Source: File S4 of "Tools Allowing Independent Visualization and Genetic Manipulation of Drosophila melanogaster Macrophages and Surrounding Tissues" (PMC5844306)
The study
The authors build transgenic Drosophila lines intended to label or genetically manipulate plasmatocytes (the macrophage-like blood cells) without using GAL4, and test them in embryos, larvae and adults by imaging and cell sorting.

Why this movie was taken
It is part of testing the cytoplasmic reporter line in larvae. A live srpHemo-3xmCherry larva, briefly anaesthetised with FlyNap, is filmed through the cuticle with a fluorescence stereomicroscope. The srpHemo promoter drives three copies of mCherry, intended to fill the cytoplasm of plasmatocytes. There is one greyscale panel; brighter means more signal in the mCherry channel. No wound or other treatment is described. The printed clock runs from 0 to 13,900 ms over 140 frames, about 0.1 s apart. The larval stage and orientation are not stated for this movie. A scale bar is drawn without a label; the matching figure gives 500 µm, but it is unsure that this applies to the movie.

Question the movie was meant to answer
Can individual plasmatocytes be seen in a live larva with this reporter, and how do they behave over several seconds?

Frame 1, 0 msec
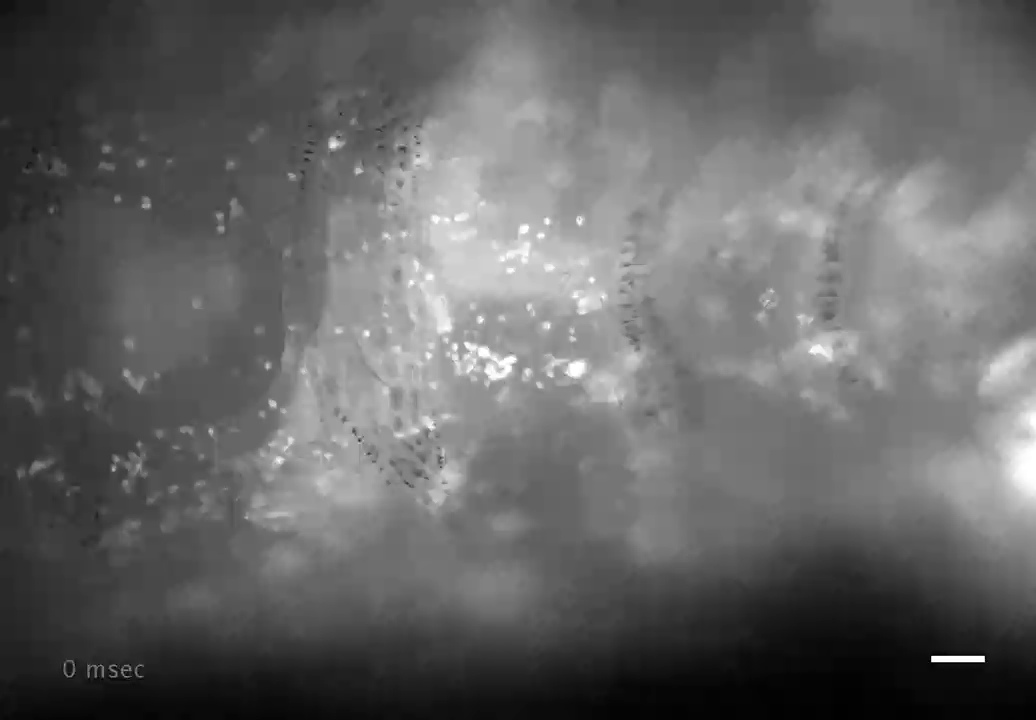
Plasmatocytes make up most of a Drosophila larva's blood cells; they engulf debris and microbes. The larva has an open circulation: the dorsal vessel and body-wall movements drive hemolymph through one shared cavity. Other work shows that some plasmatocytes drift in this fluid while others adhere beneath the epidermis in segmental sessile patches, many near peripheral neurons, and that cells can exchange between these pools. Here srpHemo drives cytoplasmic mCherry in them, and the movie asks whether single cells can be resolved through living cuticle and which stay put or move over about 14 seconds.

At the start, many plasmatocytes are already resolvable as compact bright points, some scattered singly, others crowded into patches between the cuticle's transverse rows of dark denticle-like projections. Those rows mark segments and suggest a ventral or ventrolateral view. The patches are probably sessile cells, but one frame cannot separate attached from floating cells. Broad haze probably mixes deeper, out-of-focus cells with tissue autofluorescence, so it cannot be counted as plasmatocytes; the intense glow at one edge is unidentified. A 500 µm bar would make the segments and cells implausibly large, so the true scale is probably much smaller.

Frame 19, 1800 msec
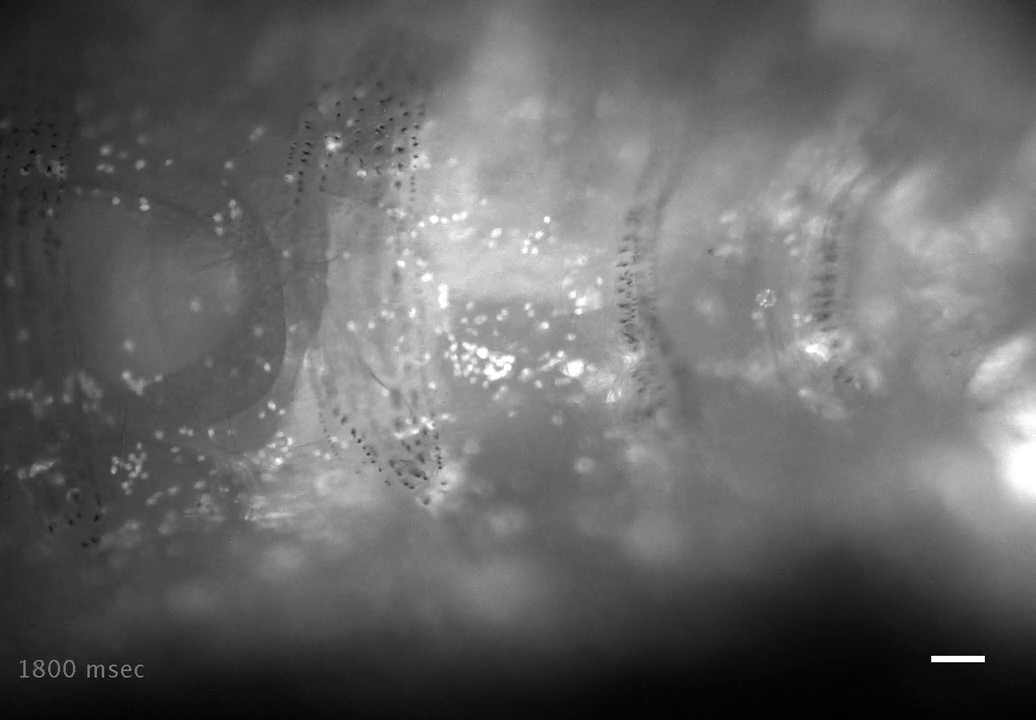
Two behaviours now separate among the plasmatocytes: some hold fast while others are already streaming through the body cavity. The dense patch in the middle segment and most of the scattered cells in the neighbouring segment keep their spacing over 1.8 seconds, staying in register with the nearby denticles. This supports the earlier guess that they are sessile cells held against the body wall, although so short a time cannot prove adhesion.

The looser group across the same segment is a mixture. A few of its cells stay put, while others travel across the body, away from the dense patch and mostly away from the broad denticle belt, the fastest at about eight cell widths per second. Beside the far denticle row, blurred cell-sized bodies also cross the body in that direction, away from the bright cluster. A shared direction in separate segments fits hemolymph flowing past attached cells better than one sliding organ, and crawling is far too slow.

Many cells and denticles look crisper only because early compression clears, so they are not new arrivals or rising mCherry expression.

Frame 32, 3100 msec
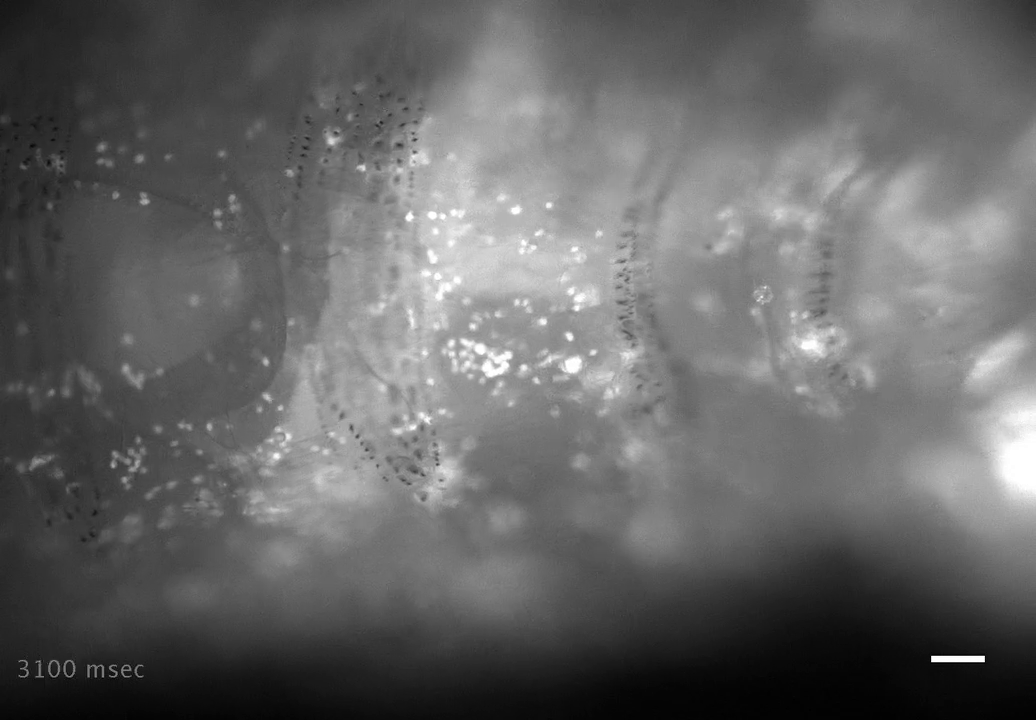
Most plasmatocytes are still held in place, while a minority keep streaming past them. The dense patch keeps its internal arrangement for another 1.3 seconds. Its slight displacement is shared by the denticles and the scattered cells of the neighbouring segment, so the larva moved a little as a whole; the cells did not crawl. This strengthens the case for sessile attachment.

In the looser group, the mobile cells keep their earlier heading, across the body and away from the broad belt. One bright cell covers about four cell widths between 2600 and 3100 ms as it leaves a short row of cells beside the belt. That row barely changes, and another cell that appears beside it by about 2400 ms then holds its place. Hemolymph probably carries the mobile cells past their neighbours, with some pausing against tissue, although cells passing through focus could also appear or vanish. A pause this brief does not show that a circulating cell has joined the sessile pool.

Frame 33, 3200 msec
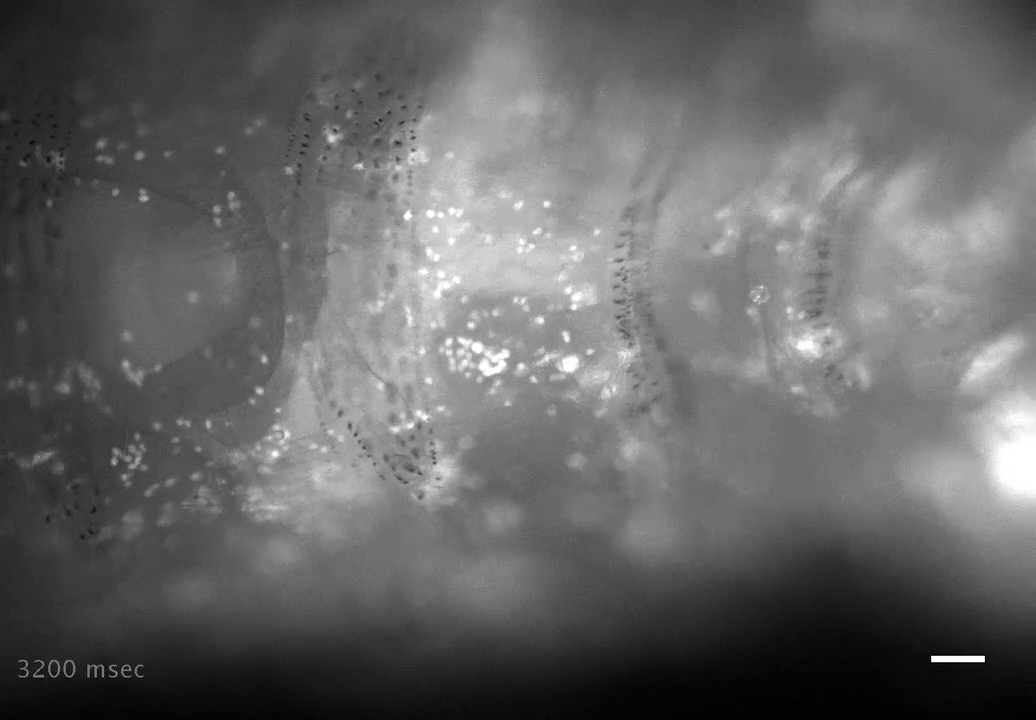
The larval body wall makes a small movement and carries the attached plasmatocytes with it; no cell visibly changes neighbours in this 0.1 s. The dense patch and the bright cluster beside the far denticle row shift the same way along the body as the nearby denticles, by about a quarter to two-fifths of a cell width, while the neighbouring segment's scattered cells slip mainly sideways across the body. Each group keeps its spacing. Cells that move in step with the cuticle are probably held against the body wall, so this is further support for a sessile pool.

The shift is slightly larger at the far denticle row than at the broad belt, as if the segments between them shorten a little. A weak body-wall muscle contraction in a lightly anaesthetised larva could do this, but the difference is small, and drift or tilt of the whole animal could look similar. The interval is too short to show hemolymph carrying cells past their neighbours, so it neither strengthens nor weakens that earlier reading.

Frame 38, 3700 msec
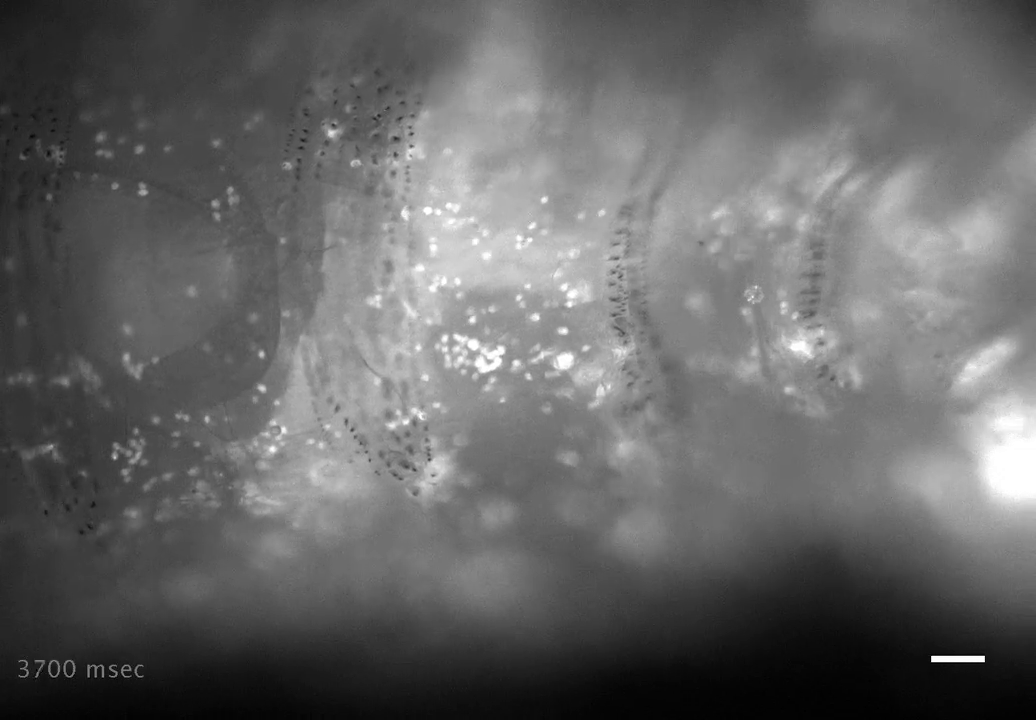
The larva's body wall keeps moving slightly, carrying its attached plasmatocytes, while a minority move independently. Cells and denticles at the far row advance toward the broad belt more than those nearer it. Beyond the belt, they move mainly sideways across the body. The segments between therefore still look slightly shortened, most of it within the first 0.3 s, which favours a weak body-wall contraction with some turning of the animal. Dark cuticle specks sharpen beyond the far row, so part of the wall has also changed depth, and tilt remains a possible contributor.

The dense patch keeps its cell pattern throughout this strain, as expected if its cells are anchored to the wall. Above it, mobile cells keep streaming across the body and away from the broad belt, the heading they held before the wall moved, so this contraction did not start that flow. Beside the far row, a small two-lobed body that had stayed near the bright cluster swings about one and a half cell widths away from it by 3600 ms. It is probably a loosely held plasmatocyte nudged by hemolymph, though the movie does not show the fluid itself.

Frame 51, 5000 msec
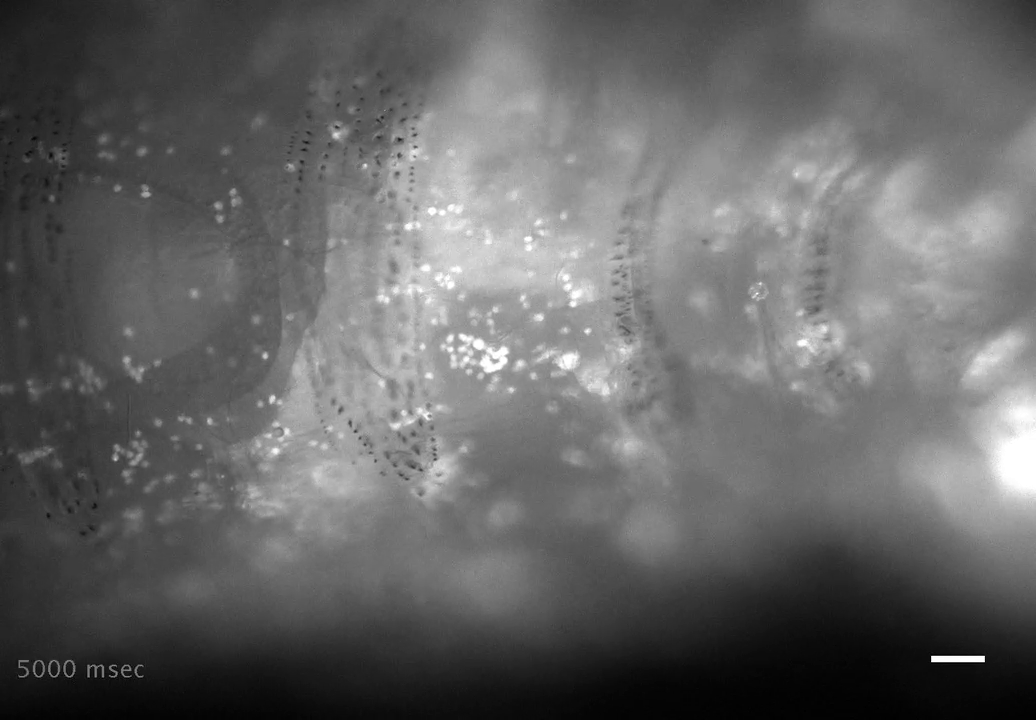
A probable plasmatocyte is now carried through the body cavity beside the far denticle row while another moves the opposite way. From about 4000 ms one bright, cell-sized body leaves the space beside a small ring-shaped cuticle mark, speeds up, and crosses the body away from the bright cluster while the denticles and cluster barely move. It covers about eight cell widths in a second, far too fast for crawling, and a change of focus cannot produce such a continuous path. It dims at the end, perhaps leaving the focal plane, and a dimmer follower takes the same route. Meanwhile the two-lobed body turns back, slides over the cluster's edge by about 4400 ms and blurs beyond it. Hemolymph may part near the ring-shaped mark, or opposed currents may lie at different depths.

The segments have largely stopped shortening, and the dense patch keeps its pattern. Even so, loose cells in the middle segment still stream across the body and away from the broad belt, some at eight to ten cell widths per second. Flow therefore does not seem to need a visible contraction; dorsal-vessel pumping could drive it, but no heartbeat is visible.

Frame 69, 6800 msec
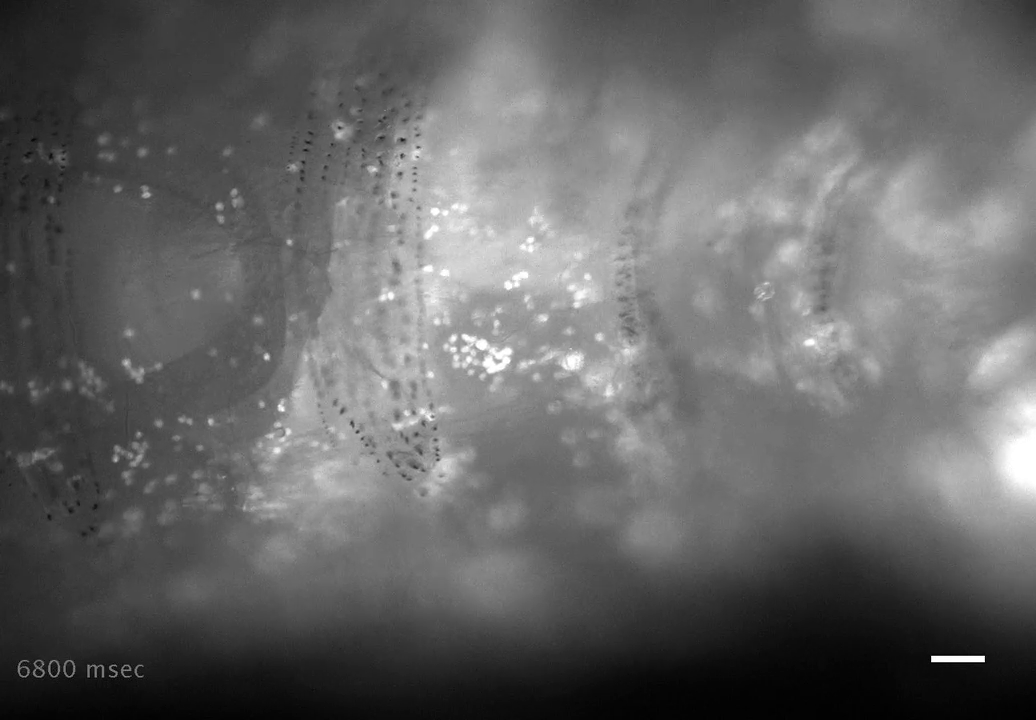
The larva's body wall appears to relax slowly while plasmatocytes, some of them joined, keep streaming past attached neighbours. Between the broad belt and the far denticle row, the segments lengthen by about 1%: the row and its neighbouring cells creep away from the belt, reversing the earlier shortening. This fits a weak contraction relaxing, although the far denticles also blur, so tilt or a change in depth may contribute. The dense patch keeps its cell pattern.

In the middle segment, about four cells bunch beside the broad belt. From about 5200 ms they leave it as one clump, unfold into a short chain and travel roughly six cell widths, while single cells overtake them the same way. Cells that turn in the fluid without parting are probably stuck to one another. Beside the far row, a blurred, cell-sized body appears by about 5300 ms, drifts about three cell widths toward the bright cluster and stops by about 6300 ms, yet the earlier traveller's follower is still moving away until about 5800 ms. Local hemolymph flow may therefore reverse or part here, but blur makes the body's identity uncertain.

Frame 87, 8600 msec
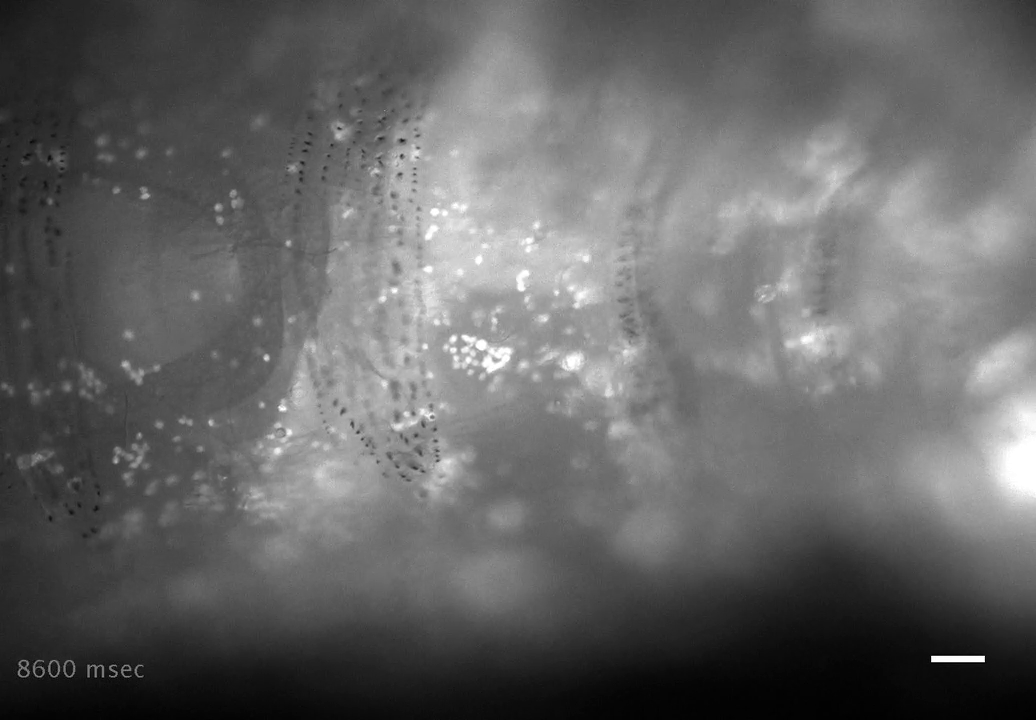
Hemolymph flow seems to slacken and then pick up again in two segments at about the same time, although the larva's body wall is now almost still. Both denticle belts and the ring-shaped mark beside the far row barely shift. In the middle segment, the chain of joined plasmatocytes stays nearly in place and slowly bends, while a single cell behind it creeps and then, after about 7900 ms, moves off more quickly away from the broad belt. The dense patch keeps its cell pattern.

Beside the far row, the body that had drifted toward the bright cluster rests beside the ring-shaped mark until about 8100 ms and then starts slowly back. From about 7900 ms small cell-sized bodies also come clear of the cluster's edge, heading away from it. With the wall this steady, a shared restart in both segments points to hemolymph rather than body-wall strain, though its pump is not visible.

A second, broader blurred body holds its place until about 8000 ms and is gone by 8300 ms, while neighbouring haze joins into a wider band. That could be deeper tissue, perhaps gut or fat body, sliding or changing depth; a modest focus change may contribute.

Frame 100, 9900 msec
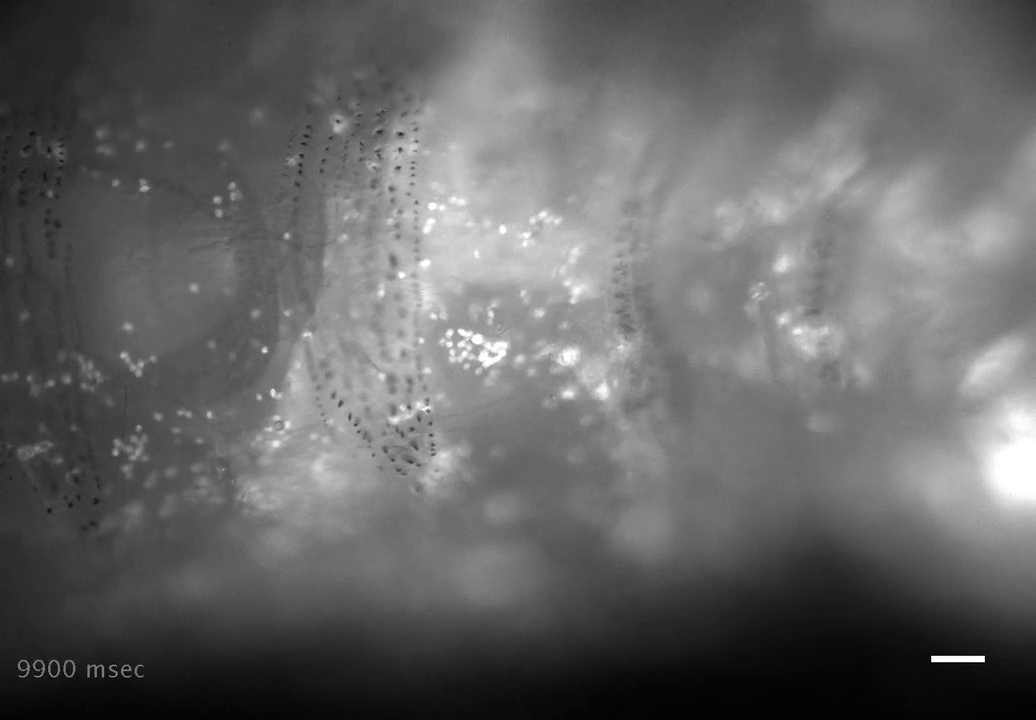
Hemolymph is probably carrying plasmatocytes briskly again in a larva whose body wall hardly changes. The wall shifts a little across the body, and the far denticle row draws very slightly toward the broad belt. The dense patch and the neighbouring segment's scattered cells keep their patterns, so these still behave as attached cells.

Beside the far row, cells now pass the bright cluster in turn. A spot leaves its edge at 8600 ms and reaches the slower body beside the ring-shaped mark by about 9000 ms; that body then creeps about one and a half cell widths farther from the cluster. Another cell approaches from the cluster's other side, crosses its edge and is clear by 9900 ms along a continuous path, while a blurred body appears farther back, heading for the cluster. The cluster's changing outline is therefore at least partly cells crossing it, which weakens the sliding-organ idea. This heading reverses the drift seen from 5300 to 6300 ms.

In the middle segment, the chain of joined cells swings about six cell widths across the body, turning without breaking, until it folds among stationary cells by 9900 ms. The shared wall movement is far too small to explain this.

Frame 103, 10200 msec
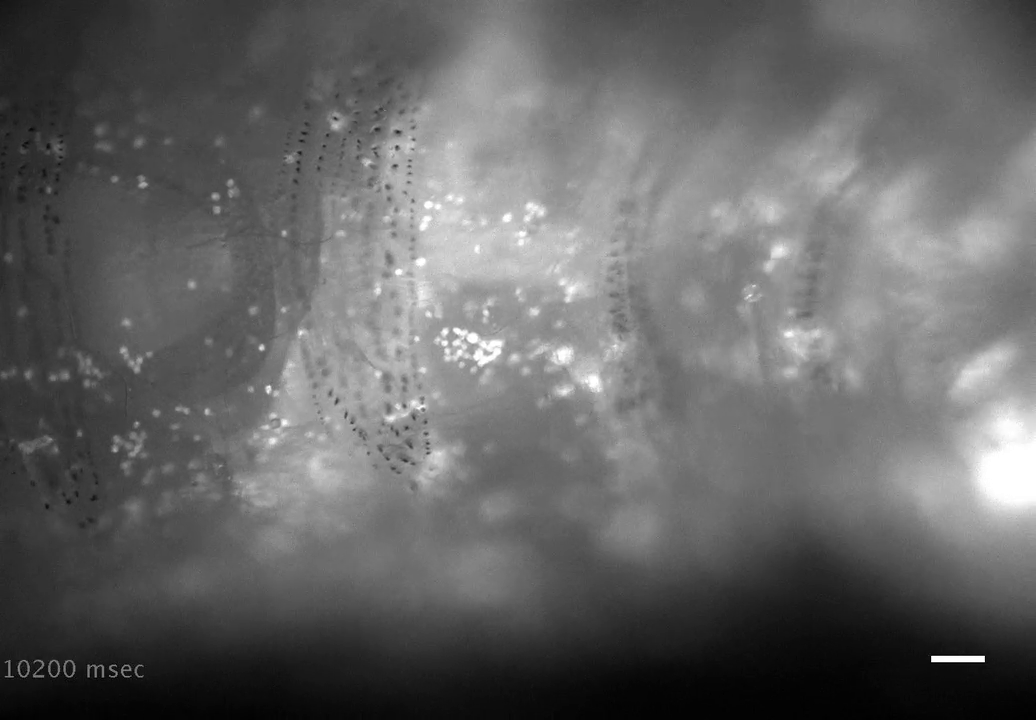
Hemolymph is probably carrying plasmatocytes past the bright cluster beside the far denticle row at its fastest pace so far. The cell-sized body that has just come clear of the cluster covers roughly five cell widths in 0.3 s, slowing as it closes on the slower bright body beyond the ring-shaped mark, until the two nearly touch. On the cluster's other side, the blurred body advances a similar distance toward it. If a plasmatocyte is about 10 µm wide, these cells move at nearly 0.2 mm per second.

Both move in the direction of the traveller after 4000 ms but almost twice as fast, and in line with the traffic since 7900 ms. Flow here thus runs mostly away from the cluster, with the opposite drift of 5300 to 6300 ms as an interruption. Because the cluster barely moves relative to the wall while these bodies pass, a single sliding organ is a poorer explanation. The slow body may be dragging against tissue or lie in a slower layer.

The far row draws about half a cell width toward the broad belt, suggesting weak renewed shortening, while the dense patch keeps its pattern.

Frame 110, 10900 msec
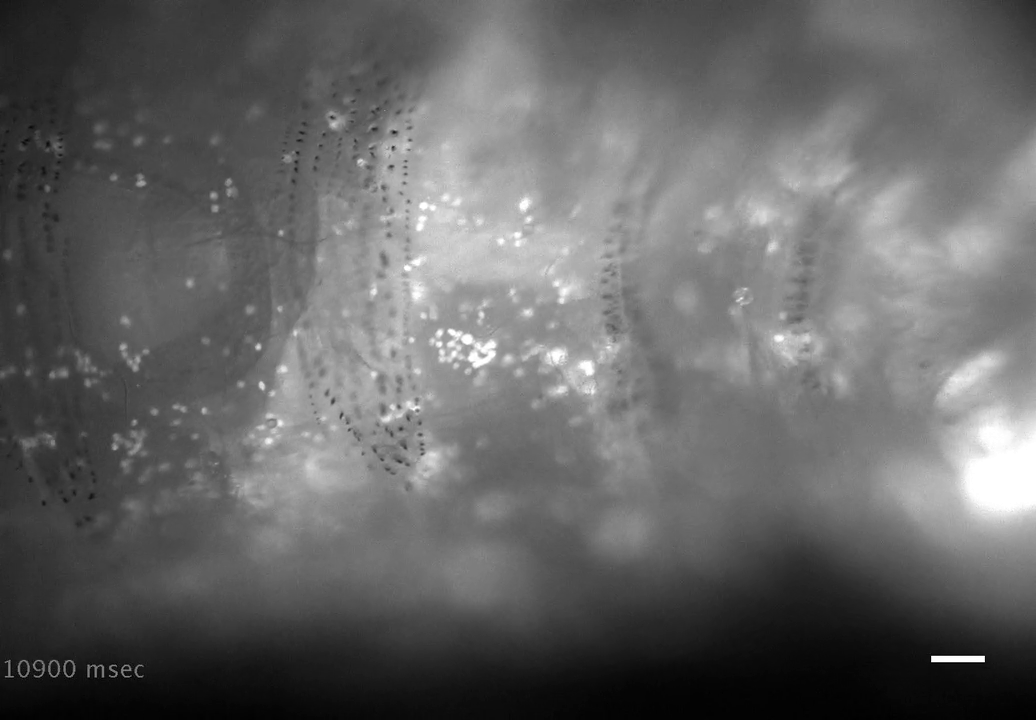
Hemolymph is probably carrying plasmatocytes one after another along the same route beside the far denticle row. The blurred body that was approaching the bright cluster meets it at about 10,300 ms and appears at its other edge by 10,400 ms, on the same line and at a similar pace. It is probably one cell passing over or under attached ones, and it covers about nine more cell widths by 10,900 ms. A dimmer body travels ahead of it.

The two bodies that had nearly touched become hard to separate and advance only about a cell width until 10,400 ms. A bright body then moves on in the same direction, gathers speed and is lost in haze by 10,900 ms. Because the follower kept moving during that stall, a local brake such as contact with tissue, or a slower layer of fluid, explains it better than a pause in flow. The two may only have overlapped at different depths, so contact is not shown.

The far row draws slightly closer to the broad belt, while the dense patch keeps its pattern. Above it, the former chain is now a loose clump beside stationary cells.

